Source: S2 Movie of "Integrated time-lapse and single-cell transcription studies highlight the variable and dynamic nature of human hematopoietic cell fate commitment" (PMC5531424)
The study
The authors isolate CD34+ cells (blood stem and progenitor cells) from human umbilical cord blood, culture them with early-acting cytokines (FLT3 ligand, SCF, TPO, IL-3), and combine single-cell gene expression measurements with time-lapse tracking to study how cells commit to a fate.

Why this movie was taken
It is one of three example clones used to illustrate the tracking of cell shape and division. A single founder cell is placed in a square PDMS microwell (125 µm wide, 60 µm deep) and followed with any descendants. Earlier work described two shapes for these cells: polarised, with lamellipodia in front and a protrusion called a uropod behind, and round. Imaging is 20x phase contrast with no fluorescent marker; no drug treatment is mentioned. There is one panel, showing one well. The red clock gives hours, from 0.0 to 105.4 h; whether zero is the start of culture or of recording is not stated. Images were acquired every minute, but the file holds about 405 distinct frames, so roughly 16 min apart on average. No scale bar.

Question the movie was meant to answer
What shape do a founder cell and any descendants have over several days, does it change, and when do cells move or divide?

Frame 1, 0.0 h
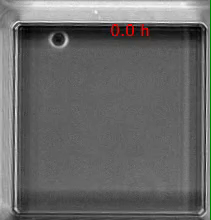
The system is one human cord-blood CD34+ cell, a stem or progenitor cell, living alone in a microwell with no neighbours, so every later cell here should be its descendant. FLT3 ligand, SCF and TPO signal through the receptors FLT3, KIT and MPL, and IL-3 through its own receptor; together they support survival and draw such cells, often quiescent when isolated, into the cell cycle. From other work, these cells can also polarise: actin polymerisation pushes out lamellipodia in front, while myosin contraction and membrane-cortex linkers gather a uropod behind, and the cell crawls. The alternative is a round cell with an evenly tensed cortex. The recording asks which shape the founder and its progeny hold, whether they switch, and how this relates to movement and division. Without a marker, fate itself is not read out.

At the start the founder is in the round state: it sits near one wall with a smooth circular outline, roughly 8–10 µm across judged against the well, and shows neither lamellipodium nor uropod. The phase halo around it fits a compact, little-spread cell. It is probably undivided and not yet crawling, but a single frame cannot show motility, cell-cycle stage or commitment.

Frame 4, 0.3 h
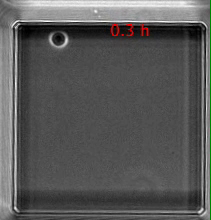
The founder stays round and stays put: over these roughly 20 minutes it keeps a smooth circular outline at the same spot beside the wall, with no lamellipodium, uropod or division. That adds a first, weak piece of evidence on motility, since a polarised, crawling blood progenitor usually moves by a cell diameter or more in this time; this cell is therefore probably not crawling, rather than caught round in a brief pause, though two time points cannot exclude small excursions between them.

Underneath, its cortex is probably under even tension, with no side yet winning the competition between actin-driven protrusion and myosin-driven contraction. Cytokine signalling and the transcription it triggers could already be under way, but they would not show in phase contrast. Entry into division would be expected over many hours to days; a shape change need not wait, because polarised blood cells can extend or withdraw a process within minutes. The darker well floor is an illumination change, not a cell response.

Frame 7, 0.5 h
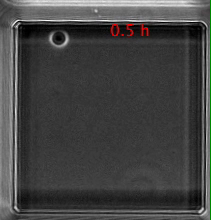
The founder did not visibly change: about half an hour into the recording it is still a single round cell with a smooth outline, at the same place beside the wall, with no lamellipodium, uropod or cleavage furrow. Any shift is well under a cell diameter and no larger than the small jitter of the well itself, so a third time point modestly strengthens the view that this cell is not crawling.

A round shape held this long suggests that no stable front-rear axis has formed, probably because actin and myosin activity stays balanced around the cortex. The rounding is unlikely to be mitotic, since there is no sign of elongation or furrowing, but half an hour is too short to exclude it. The smooth, unblebbed edge also gives no hint of apoptosis, although stillness alone cannot tell a quiescent cell from one preparing to enter the cycle.

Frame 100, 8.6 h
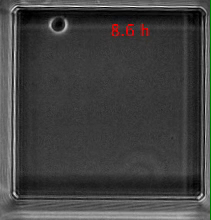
The founder remains a single, undivided and mostly round cell through the first 8.6 h, but its cortex starts to show brief local unevenness. It looks round in nearly every frame to 5.0 h; after that its edge opens toward the wall at 5.2 h, a small point appears on one side at 5.7 h, the outline tapers toward the wall at 7.6 h and has an uneven edge at 7.8 h. Each irregularity is gone by the next frame or so, about a quarter of an hour later. The cell keeps its place beside the wall to within a few micrometres once the drift of the whole well is removed. Small, unstable imbalances between actin protrusion and cortical tension are the probable basis, with no lasting front or rear; weak adhesion to the well floor could also contribute.

This duration makes mitotic rounding a poor explanation for the shape, since mitosis usually takes about an hour and no daughters have appeared. The delay fits other work in which cord-blood CD34+ cells need one to several days of cytokine stimulation before first dividing. The founder is probably still in G0 or a long G1, perhaps changing its transcription and building biomass, but there is no clear enlargement and phase contrast cannot show its gene expression. Its recovery each time favours a living cell.

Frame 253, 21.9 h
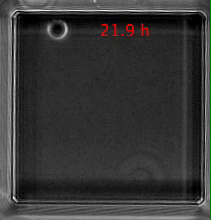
The founder now breaks its round symmetry again and again, always briefly. It stretches obliquely toward the wall at 9.1 h, tapers into the well at 9.7 h and stretches toward the wall at 10.7 h, and is round in the frames between. Narrower projections follow: a small one at 13.3 h, a knob about 4 µm long at 18.0 h, a thin process along the wall at 20.3 h, a tail reaching into the well at 21.1 h and another knob on a different side at 21.7 h. Almost all are gone about a quarter of an hour later, and at 21.9 h it is close to round. It stays beside the same wall, so none of this becomes migration.

Actin-driven protrusion or local contraction probably overcomes cortical tension at one spot, then tension restores the sphere. The tail and knobs look like a uropod, but they point in changing directions and without movement front and rear cannot be assigned, so the cell seems to start polarising without fixing an axis. Aborted division is unlikely, as no furrow or daughters appeared.

At nearly 22 h the founder is still undivided, consistent with a long delay before first division. It is about a tenth wider than at the start, roughly 11.4 against 10.4 µm, which probably reflects slow growth, though focus may contribute.

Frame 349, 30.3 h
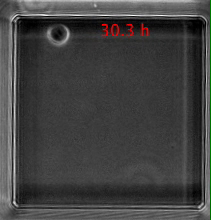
The founder keeps making short-lived breaks in symmetry, and one lasts longer than the rest. A small projection appears toward the wall at 23.0 h, a tapered one ending in a knob points toward the nearer side wall at 24.8 h, and the cell is egg-shaped at 25.3 h; it is round or nearly so in between. Then from 26.4 to 26.9 h three successive frames show an elongated body with a knobbed tail, a thin process and another knobbed tail, all on the same side facing the side wall. By 27.4 h it is round again, and only small bumps follow, as at 28.2 and 29.5 h. The narrow, knobbed forms resemble a uropod, and holding the same side for about half an hour is the nearest thing yet to a polarised state. Still, the body shifts only a few micrometres, so this is not migration, and front and rear cannot be assigned. Repeated retraction and a surviving cell argue against apoptosis.

The founder is still undivided at 30.3 h and about a tenth wider than at 21.9 h. This makes growth more plausible, as expected if cytokines have drawn it into late G1 or beyond, although focus may still contribute. Faint oblique structure now crosses its interior; it could be nuclear or, more speculatively, an early mitotic arrangement, but with no furrow or daughters that remains unproven.

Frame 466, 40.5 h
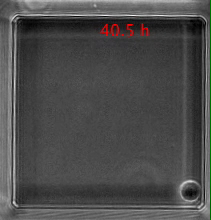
The founder gives up its stationary life and crosses the well, but as a round cell. Until 37.8 h it stays beside its wall, still changing shape briefly: oblong at 31.3 h, a small knobbed projection at 33.7 h, irregular at 36.0 and 37.0 h. It comes off the wall between 37.8 and 38.1 h and reaches the diagonally opposite corner at 40.4–40.5 h.

The trip covers about 140 µm in 2.6 h, a steady 0.9–1 µm/min, and in all of the roughly ten frames taken in transit the cell is round, with no lamellipodium or lasting tail. A crawling blood progenitor should show a front and rear at least some of the time. In another well of the same study round cells glide at about 0.9 µm/min toward the same corner while staying round, whereas polarised cells roam the whole well. Passive transport, by a slight tilt or slow flow, of a cell that has lost its hold on the wall is therefore the likelier explanation. Crawling that falls entirely between frames is not excluded. What released the cell is unknown; its own shape changes may have helped.

The founder is still undivided, so the early mitotic arrangement considered at 30.3 h is unlikely. It looks about a tenth wider than then, near 14 µm, probably through growth, though leaving the shaded wall also changes its contrast.

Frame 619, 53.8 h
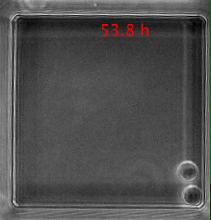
The founder completes its first division between 42.5 and 42.8 h, turning this well into a two-cell clone. At 42.5 h it is single, round and at its widest so far, as a cell nearing mitosis would be; a quarter of an hour later two touching lobes lie side by side in the corner. The long delay fits slow cytokine-driven entry into the cycle. The daughters are smaller and similar in size, as expected from a roughly equal split.

The sisters briefly differ in shape. The outer one is bean-shaped at 43.3 h, perhaps as its cortex is rebuilt after cytokinesis, and soon round. At 44.9 h it is pear-shaped, with a blunt lobe pointing into the well, and at 45.1 h it lies several micrometres farther from its sister with a small knob trailing toward her. That looks like a short polarised step, and at more than 2 h after birth local actin protrusion and contraction explain it better than recovery from division. It is round and closer again by 45.4–45.7 h, so this does not show different fates.

From then on both look round in each frame and stay side by side, shifting by several micrometres. By 53.8 h they approach the founder's diameter, suggesting growth in a new interphase, though focus may contribute.

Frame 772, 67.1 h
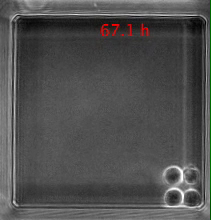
The clone goes through its second round of division, from two cells to four, and the sisters divide close together but not simultaneously. Until 62.4 h both stay round at their places in the corner. Then the outer sister, now visibly broad, leaves the side wall, travels more than 15 µm and settles on the adjacent wall by 63.1 h, round throughout. It divides there between 63.4 and 63.7 h into two bean-shaped daughters of similar size. The corner sister divides between 66.0 and 66.3 h, about 2.6 h later.

These cycles lasted about 21 and 23.5 h, roughly half the founder's wait. Other work on single cord-blood stem cells also finds the second division always quicker than the first, because the first includes exit from quiescence (PMC4359055).

The first-born pair rolls back over its relatives, one to the side wall and one to the inner position, while the younger pair holds the corner and the adjacent wall. The cells stay clustered, probably through weak motility and confinement. Three are round at 67.1 h; the side-wall cell has an uneven rim and small knobs. It belongs to the older pair and is already more than 3 h old, so local blebbing or protrusion explains this better than recovery from cytokinesis, though early apoptotic blebbing cannot be excluded yet.

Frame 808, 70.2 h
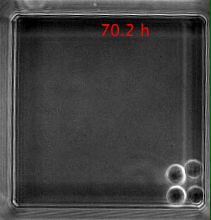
The clone settles into a new interphase: all four cells survive the second round of division and none divides again. The side-wall cell that carried knobs at 67.1 h is smooth by 67.3 h and round soon after, and stays intact. Early apoptosis is therefore unlikely; the knobs were more probably brief blebs or protrusions, which form where cortical tension or actin growth locally lifts the membrane. The younger cell on the adjacent wall shows a similar irregularity at 67.6 h and is smooth by 68.1 h. At little more than an hour after its birth, that one could reflect a cortex still rebuilding after cytokinesis.

The side-wall cell then shifts back and forth along its wall, once by about 9 µm in a quarter of an hour, opening and closing gaps with its relatives. It stays round and gains little net distance, so passive jostling of a weakly attached cell explains this at least as well as crawling. The cluster stays in its corner, with no sustained polarised state.

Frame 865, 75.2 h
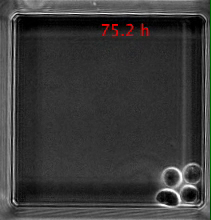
The clone stays at four cells and loosens, then regroups in its corner, before one member breaks its round symmetry. Around 71–73 h the outer cell moves out along the side wall, its inner sister settles beneath it, and the cell on the adjacent wall slides several micrometres outward. By 73.6 h the outer one has come off the wall and taken the inner place, so these two sisters exchange positions; by 74.4 h all are clustered again. Such easy separation argues against firm cell–cell adhesion. The moving cells are mostly round, so passive jostling remains as plausible as crawling.

The adjacent-wall cell shows most of the cortical activity. It has an irregular, knobby rim at 71.5 h that is smooth a quarter of an hour later, is slightly oval at 74.4 h and round at 74.9 h, then by 75.2 h is clearly elongated along the wall, with a blunter, narrower end pointing away from its relatives. Local actin protrusion or uneven cortical contraction probably drives this. It may be early polarisation, but front and rear cannot be assigned yet. Division is less likely only about 9 h after its birth, with no clear furrow.

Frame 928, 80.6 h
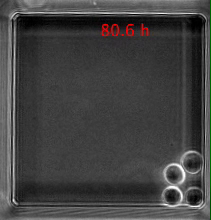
The elongated cell rounds up within about a quarter of an hour, so its asymmetry was another brief break in symmetry, not a lasting polarised state. It is round by 75.4 h while still in place, and by 75.7 h has moved about 11 µm along the wall, toward its narrower end. That end may have been a short-lived actin-driven front, but a relative moves in between it and the corner cell at the same time, so being pushed outward is an alternative. The four cells form a loose chain, and by 78.0 h the outer cell has slid back most of the way.

The clone then keeps rearranging in its corner, and the cell on the side wall shifts repeatedly up and down, once by about 14 µm. Nearly all are round in each frame, apart from a briefly flattened bottom-wall cell at 80.4 h, which again fits weak adhesion and passive jostling at least as well as crawling.

No cell divides. The side-wall cell is now nearly a tenth wider than at 75.2 h, probably through interphase growth, though focus may contribute. At about 14 and 17 h after the last divisions, the clone is still short of the previous cycle lengths.

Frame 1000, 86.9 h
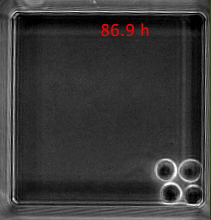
The clone stays at four cells and appears to keep growing toward a possible third round of division. The side-wall cell is the largest, about 14 µm across, but hardly wider than at 80.6 h; its relatives on the adjacent wall and in the corner have broadened slightly, though focus may contribute. The older pair is now about 23 h old and the younger about 21 h, within the range of the previous two cycles. The side-wall cell may be nearest to mitosis, but its size alone cannot show that, and no furrow has appeared.

The outer wall cell briefly loses its round symmetry at 83.8 h, with an uneven, slightly indented edge facing the corner cell, and is smooth again by 84.0 h. Its cortex probably contracted or protruded locally before tension rounded it; the recovery and absence of daughters argue against apoptosis or division.

Early on, the side-wall cell slides about 7 µm back toward the corner, and the clone settles into a loose two-by-two cluster. The cells shift only a few micrometres and look round in nearly every frame, so no sustained polarised state or migration has emerged.

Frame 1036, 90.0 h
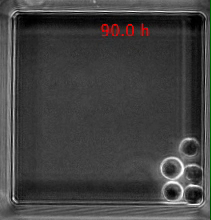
The clone enters its third round of division: between 87.7 and 87.9 h the large side-wall cell divides, taking the clone from four cells to five and supporting the earlier suggestion that it was nearest to mitosis. The furrow fell between frames, but round mother became two touching daughters within about a quarter of an hour, so cytokinesis itself was quick. Born at about 63.5 h, this cell had a cycle of about 24 h, close to the previous ones. The daughters are similar in size and each about four-fifths of the mother's width, as expected when volume is shared roughly equally.

The sisters then part. The outer one moves along the side wall until, by 90.0 h, a gap of a few micrometres separates them. It is round in most later frames, so weak adhesion and passive drift explain this at least as well as crawling. The inner sister's outline is somewhat angular at 88.0 h and uneven again at 90.0 h, perhaps from cortical reorganisation or contact with the wall and its neighbours.

The other three remain undivided; the inner cell looks slightly broader, which may reflect growth or focus.

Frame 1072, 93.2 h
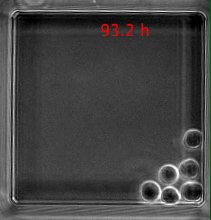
The clone's third round of division continues: the large inner cell divides between 91.8 and 92.1 h, making six cells. It was flagged as slightly broader at 90.0 h, so growth now looks the likelier reading. Sister of the side-wall cell, it divided some 4 h after her, with a cycle of about 28 h, so timing is spreading within the clone. Its two touching daughters are smaller than the mother and roughly equal; within about a quarter of an hour the one nearer the corner slips into the space between the two bottom-wall cells.

That space opened by 90.8 h, when the outer bottom-wall cell slid about 10 µm away. It is round as it moves, again compatible with weak adhesion, but at 91.3 h it is elongated with an uneven outer end, and by 91.6 h rounded again.

The outermost side-wall cell loses its round shape from 90.6 h, becoming oblong and then indented at 91.6 h, probably through uneven cortical contraction. It is round again by 91.8–92.1 h and later about 8–9 µm farther out, so the asymmetry was again brief. The corner cell is angular at 91.8 h, pointing into the gap, and oblong at 93.2 h; this could be confinement or early division, but no furrow is clear.

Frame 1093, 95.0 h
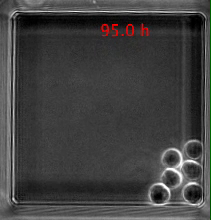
The clone stays at six cells and draws together, with no further division. The oblong shape of the corner cell flagged at 93.2 h was not cytokinesis: it is rounder by 93.4 h, oblong again at 94.5 h and round at 95.0 h, so confinement or fluctuating cortical tension is likelier. This cell and the outer bottom-wall cell are sisters born at about 66 h, now 29 h undivided, already beyond the cycles of both cousins that have divided, so timing within the clone keeps spreading.

The outermost side-wall cell tapers toward its relatives at 93.4 h, then by 93.7 h has moved about 7 µm that way and is round by 94.2 h. Here asymmetry precedes movement in the same direction, which hints at brief active polarisation, although no lasting lamellipodium-uropod state forms. The side-wall cell below it is stretched along the wall at 93.9 h and rounder by 94.2 h. After 93.7 h the bottom-wall daughter leaves the wall and the inner cell shifts outward with it. Both stay nearly round, so pushing by neighbours or drift with weak adhesion remains plausible.

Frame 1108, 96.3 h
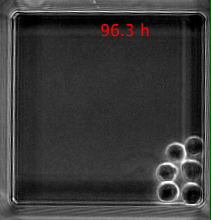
The clone stays at six cells, but the two youngest sisters, born at about 92 h, now show most of the cortical activity. The inner cell becomes irregular on its edge facing the open well at 95.3 h. By 95.5 h its body has shifted about 4 µm toward the side wall, with the tapered end behind. That resembles a brief rear, but the cell barely moves afterward, and it is round again by 96.0 h. Its sister is oval at 95.3 h, rounds up, then shows a small notch and point facing its relatives at 96.3 h. More than 3 h after birth, rebuilding after cytokinesis is a weak explanation; local actin protrusion or contraction is likelier, though contact forces could contribute.

The outer bottom-wall cell slides about 5–6 µm toward the corner, back, and in again, while staying nearly round, which fits jostling. The corner cell is oblong again at 96.0 h, then rounder, with no furrow. Both remain undivided after about 30 h.

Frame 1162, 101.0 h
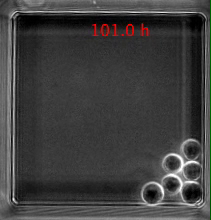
The clone stays at six cells and keeps breaking and restoring round symmetry without dividing or settling into migration. The outermost side-wall cell moves about 11 µm outward by 97.3 h, drifts back by 98.1 h, then turns angular at 99.4 h and has a flattened, notched edge facing its relatives at 100.2 h. By 101.0 h it is round and nearer them. About 13 h after its birth, local actin protrusion or cortical contraction explains this better than recovery from cytokinesis. The younger sister loses its notch by 97.1 h but is irregular again at 98.6 and 99.4 h, so its asymmetry recurs.

The outer bottom-wall cell slides out about 6 µm by 97.9 h, returns, then ends about 10 µm out. Both times the younger sister settles toward the gap, so wedging and jostling between weakly attached cells remains plausible.

That bottom-wall cell and its sister in the corner have now gone about 35 h undivided, longer than their cousins' completed cycles of 24 and 28 h. Their cycles may be slowing or paused, but shape alone cannot tell.

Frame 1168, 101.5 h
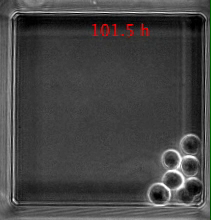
The corner cell divides between 101.3 and 101.5 h, taking the clone from six cells to seven. It is still single and rounded at 101.3 h, then appears as two smaller, closely apposed lobes set obliquely in the corner. Cleavage therefore happened within about a quarter of an hour, though the daughters may still share a bridge. Their outlines overlap and one has a weaker halo, perhaps because it lies at a different height, so whether the split is equal cannot be judged.

This cell's cycle lasted about 35 h, so of the two possibilities raised at 101.0 h, slowing rather than arrest fits it. Division timing now spans more than 13 h within one generation; of that generation only its sister, the outer bottom-wall cell, remains undivided.

As the daughters form, the side-wall cells and the younger sister shift about 2–4 µm away from the corner while staying nearly round. The elongating mitotic cell probably pushed these weakly attached relatives. The bottom-wall cell instead moves inward about 5–6 µm, so jostling also contributes.

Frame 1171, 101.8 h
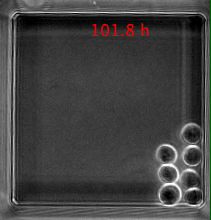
The two newborn corner cells round up and separate, completing the split seen at 101.5 h and keeping the clone at seven. Their centres move from about 8–10 to 12 µm apart, and their pairing turns from oblique to nearly parallel to the side wall, with one in the corner and its sister beyond it. Cortical tension probably rounds each daughter as the furrow finishes, though a thin bridge could remain. Now that they can be told apart, they look broadly similar in size; the corner daughter is slightly flattened, probably by confinement, and a difference in height limits the comparison.

Their separation supports the pushing suggested earlier: both side-wall cells move about 7 µm outward while staying round, and the two inner cells shift 4–5 µm away from the corner. The bottom-wall cell instead slides about 7 µm inward, into space a daughter vacated, and probably helps wedge the inner cells outward. It remains the broadest cell, about 14–15 µm across and undivided about 36 h after its birth, so it may be near mitosis too.

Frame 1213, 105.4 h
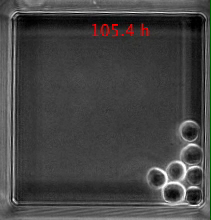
The last undivided cell starts to divide but does not finish. Between 102.3 and 102.5 h the outer bottom-wall cell, about 36 h old, cleaves into two similar lobes, so eight cell bodies are visible. At 102.8 h the lobes are about 12 µm apart and joined by a thin neck. At 103.1 h a single round cell of the mother's width, about 14.5 µm, sits there instead, and the count is seven to the end. The furrow or late bridge has most likely regressed and the daughters fused back, leaving a probably binucleate, tetraploid cell; nuclei are not marked. One daughter hidden above another is less likely, because the cell has the mother's size and moves as one body.

The refused cell stays restless: notched and oblong at 103.6 h, angular at 104.1 h, round at 104.9 h, two-lobed with an indentation at 105.1 h and rounder again at 105.4 h. Unstable contractility or a fresh attempt at cleavage could explain this. In other work early megakaryocytes form a furrow that later regresses (PMC3021501), but an accidental failure fits too, and fate is unread.

The two inner sisters rearrange by 103.1 h, one sliding about 9 µm toward the corner while the other moves outward. The corner daughters stay intact and separate, flattened where confined. No cell dies and none holds a lasting polarised state.

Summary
A single cord-blood CD34+ cell, supported by early-acting cytokines, slowly enters the cycle and founds a clone that reaches seven cells, briefly eight. Cytokine receptor signalling probably drives growth and cycle entry, while actin protrusion and cortical tension set shape; none of these is measured here. The founder stays beside one wall to 37.8 h, mostly round and slowly widening, but repeatedly puts out tails and knobs that vanish within minutes to half an hour. It crosses to the opposite corner by 40.5 h while round, probably carried, and divides at 42.5–42.8 h. Its daughters divide at 63.4–63.7 and 66.0–66.3 h, after about 21 and 23.5 h. The older pair of granddaughters divides at 87.7–87.9 and 91.8–92.1 h, after 24 and 28 h. In the younger pair one divides at 101.3–101.5 h, after 35 h; the other cleaves at 102.3–102.5 h but is one cell again by 103.1 h. Progeny stay loosely grouped in the corner, mostly round. No death is seen.

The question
The movie answers this well. Round is the prevailing shape for founder and descendants (0.0, 30.3, 95.0 and 105.4 h). Shape does change, often but briefly: a tail at 21.1 h, a knobbed tail at 26.4–26.9 h, an elongated cell at 75.2 h, notched cells at 96.3 and 99.4 h. No cell holds a lasting lamellipodium–uropod state. Division is clear, giving two cells by 42.8 h, three by 63.7, four by 66.3, five by 87.9, six by 92.1 and seven by 101.5 h. Movement is clear at 37.8–40.5 h and as local rearrangement later; round shapes in transit favour passive drift. Events shorter than the 16 min between frames could be missed, and fate is unread.

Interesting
1. The last division fails. The bottom-wall cell forms two lobes, joined by a thin neck at 102.8 h, then returns to one cell of the mother's size. Furrow regression is fairly sure; a binucleate product is likely but unproven. Early megakaryocytes do this (PMC3021501), and committed megakaryocyte progenitors average a 35.7 h cycle (PMC9519589), close to this cell's 36 h. TPO is present, so a megakaryocyte bias is a tempting guess, with low confidence. A nuclear marker and CD41 staining would test it.

2. Cycle length follows the sister pair. The older pair takes 24 and 28 h, the younger 35 and 36 h. Slowing may be inherited from the mother, but one clone cannot show it. Sister and cousin correlations across many clones would.

3. Round cells end in one corner. The founder drifts about 140 µm there at 0.9–1 µm/min, and round cells in another well of the study glide at about 0.9 µm/min to the same corner, while polarised ones roam. Tilt or flow probably carries cells lacking a front and rear; confidence is moderate. Beads in empty wells would test it.

4. Symmetry breaks recur without lasting polarity. Cells in the study's other wells polarise and crawl, so the well itself does not prevent it; an internal difference is likelier, but speculative. A live actin and myosin reporter would help.

